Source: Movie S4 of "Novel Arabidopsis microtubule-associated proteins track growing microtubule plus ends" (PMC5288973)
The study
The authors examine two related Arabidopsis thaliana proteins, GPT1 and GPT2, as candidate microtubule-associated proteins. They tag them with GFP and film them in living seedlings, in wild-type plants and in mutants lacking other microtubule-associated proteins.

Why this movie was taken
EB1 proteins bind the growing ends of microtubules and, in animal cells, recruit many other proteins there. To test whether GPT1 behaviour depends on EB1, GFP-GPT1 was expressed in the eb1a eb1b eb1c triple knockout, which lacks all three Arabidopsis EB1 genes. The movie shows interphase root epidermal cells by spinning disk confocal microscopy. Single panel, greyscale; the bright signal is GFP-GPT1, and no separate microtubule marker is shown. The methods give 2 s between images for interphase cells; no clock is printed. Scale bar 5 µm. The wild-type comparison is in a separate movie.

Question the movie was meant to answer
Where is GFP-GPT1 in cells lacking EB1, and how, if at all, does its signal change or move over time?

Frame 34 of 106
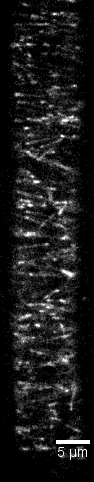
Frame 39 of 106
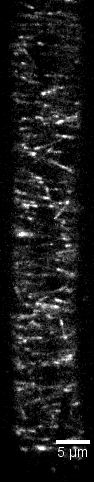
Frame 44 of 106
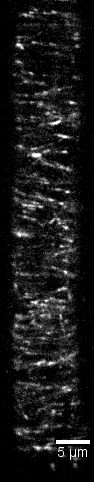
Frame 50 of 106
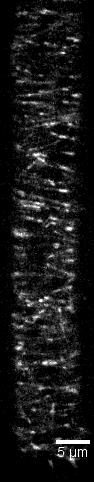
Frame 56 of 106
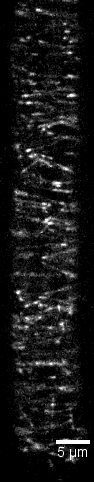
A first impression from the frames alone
GPT1 leaves the sides of an oblique track almost at once while its tip keeps the signal, and the track later relights. Seen: at frames 39-40 GPT1 lines the whole oblique track and is brightest at the lower tip. By frame 43 only a short piece at the tip remains, and the notes place the loss in a single 2 s step. Around frames 50-52 signal returns along a similar line. Known: losing about 2 µm in 2 s is much faster than the Arabidopsis shrinkage rate cited in the notes. Inference: side-bound and tip-bound GPT1 may be two separately controlled states, with the side-bound state switching along microns of one microtubule together. Independent molecular exchange would dim the track gradually, so a step would suggest a cooperative or signal-driven change. A local axial movement of the microtubule is the main rival.

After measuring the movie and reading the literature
Fading tail behind a growing microtubule tip
In one crowded spot of one cell, a plant protein that rides growing microtubule ends fades from the track behind one tip while the tip keeps growing; the fading is better described as a noisy decline over 10-20 seconds than as a sudden switch, and many other tips in the same movie do the same.

GPT1 rides the growing ends of plant microtubules and binds their sides more weakly. The first reader saw one oblique track, in cells lacking EB1, lose its side signal within 2 s while its tip stayed bright, then relight, and proposed that side-bound GPT1 switches along microns together.

The deciding tests cannot be run here. There is no tubulin marker and one focal plane, so nobody can say from this movie whether the microtubule behind the tip was still present and in focus.

The event is real in one track. At frames 39-41 a lit trail about 2.5 µm long lies behind the tip; at frame 42 little but the tip is visible. The tip keeps growing at about 5.5 µm/min.

The sudden step is not supported. Trail contrast falls from 81 at frame 35 to 46, 41, 25, 35 and 15 at frames 40-44. The drop at 42 is matched by 24% of 217 bright segments elsewhere. Smooth declines fit better than a step, and the test recognised 52 of 54 artificial steps, though those were larger. Against me, the best-placed step is at frame 42 and the trail is nearly flat over frames 38-41, so a small step is not excluded.

The relight is not established on the same line. The axis stays low at frames 48-52. At 53-54 it rises modestly above the random 95th percentile, but the best-fitting line is displaced and rotated, its strength is within a broad-search null, and other comets run beside it.

The event is not unusual. Across 309 automatically tracked comets in this movie, signal at a fixed point falls to half in about 8 s, and 130 of 241 tracks with lit trails show at least one 40% trail loss in one frame with the tip kept. Both tubulin-marked movies measured show such losses: 18 of 29 and 23 of 34 lit tracks. In wild type, tubulin stayed at 80% or more in 21 of 24 losses; in spr1 in only 16 of 41, so there microtubule loss or movement may contribute. These tracks were not checked by eye and the fields are crowded.

The likeliest account is the paper's own: GPT1 is highest at the tip and declines to a weak lattice level, plotted for this mutant in Fig. 6b and echoed in Figs S2-S4. The trail here is brighter than average, perhaps from an overlapping microtubule. Severing, known in Arabidopsis, and defocus are untested, not disproved. One noisy event gives no support for cooperative switching.

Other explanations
1. Loss of the lattice by severing (about 10%). FOR: the track crosses others; severing at crossovers and branch bases is known, with fast new-plus-end loss (PMC8211667). In the spr1 movie tubulin also dimmed below 0.8 in 25 of 41 one-step trail losses, so some such events may be microtubule loss or movement. AGAINST: in wild type tubulin stayed at 0.8 or more in 21 of 24; here no end is seen travelling along the trail. Needs tubulin; not run.
2. Local axial movement (about 9%). FOR: upper end near the cell margin. AGAINST: steady sharpness, zero drift, but only whole-frame. Needs focal planes; not run.
3. Second overlapping microtubule or comet (about 9%). FOR: crowded area, trail brighter than average. AGAINST: not resolved as a separate object.
4. Cooperative or signalled switching of side-bound GPT1 (about 2%). FOR: appearance of frames 41 v 42; a step fit lands at 42. AGAINST: smooth fits do better and no relight on the same line. FRAP and faster imaging not possible here.

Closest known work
Nearest: PMC5288973 (source, opened): same protein, genotype and movie; tip-high, lattice-low average from 20 microtubules. Left as new: only a rough time course of trail fading, no new phenomenon. 
PMC8211667 (opened at passages): katanin release and crossover severing in Arabidopsis; could explain a trail vanishing with a surviving tip; no GPT1 measured in the passages read. 
PMC13619133 (abstract opening only): cooperative tau envelopes; resembles the proposed switching, but an animal protein. 
PMC2761489 (abstract opening only): EB1 and tubulin nucleotide state; different protein.

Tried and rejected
Fixed-line kymograph: blurred by crossing comets. Background-subtracted bins, offset/angle search, step/linear/exponential fits with synthetic control, drift, focus, duplicates and dimming. Tubulin-persistent segments: GPT1 drops of 40% or more in 16 of 76 and 8 of 47 steps (21%, 17%). Strict GPT1-off/tubulin-on search: 4 of 106 and 7 of 76 samples, mostly crowded, not used as support. Automated comet tracking in three movies; track identities were not checked by eye. Five searches.

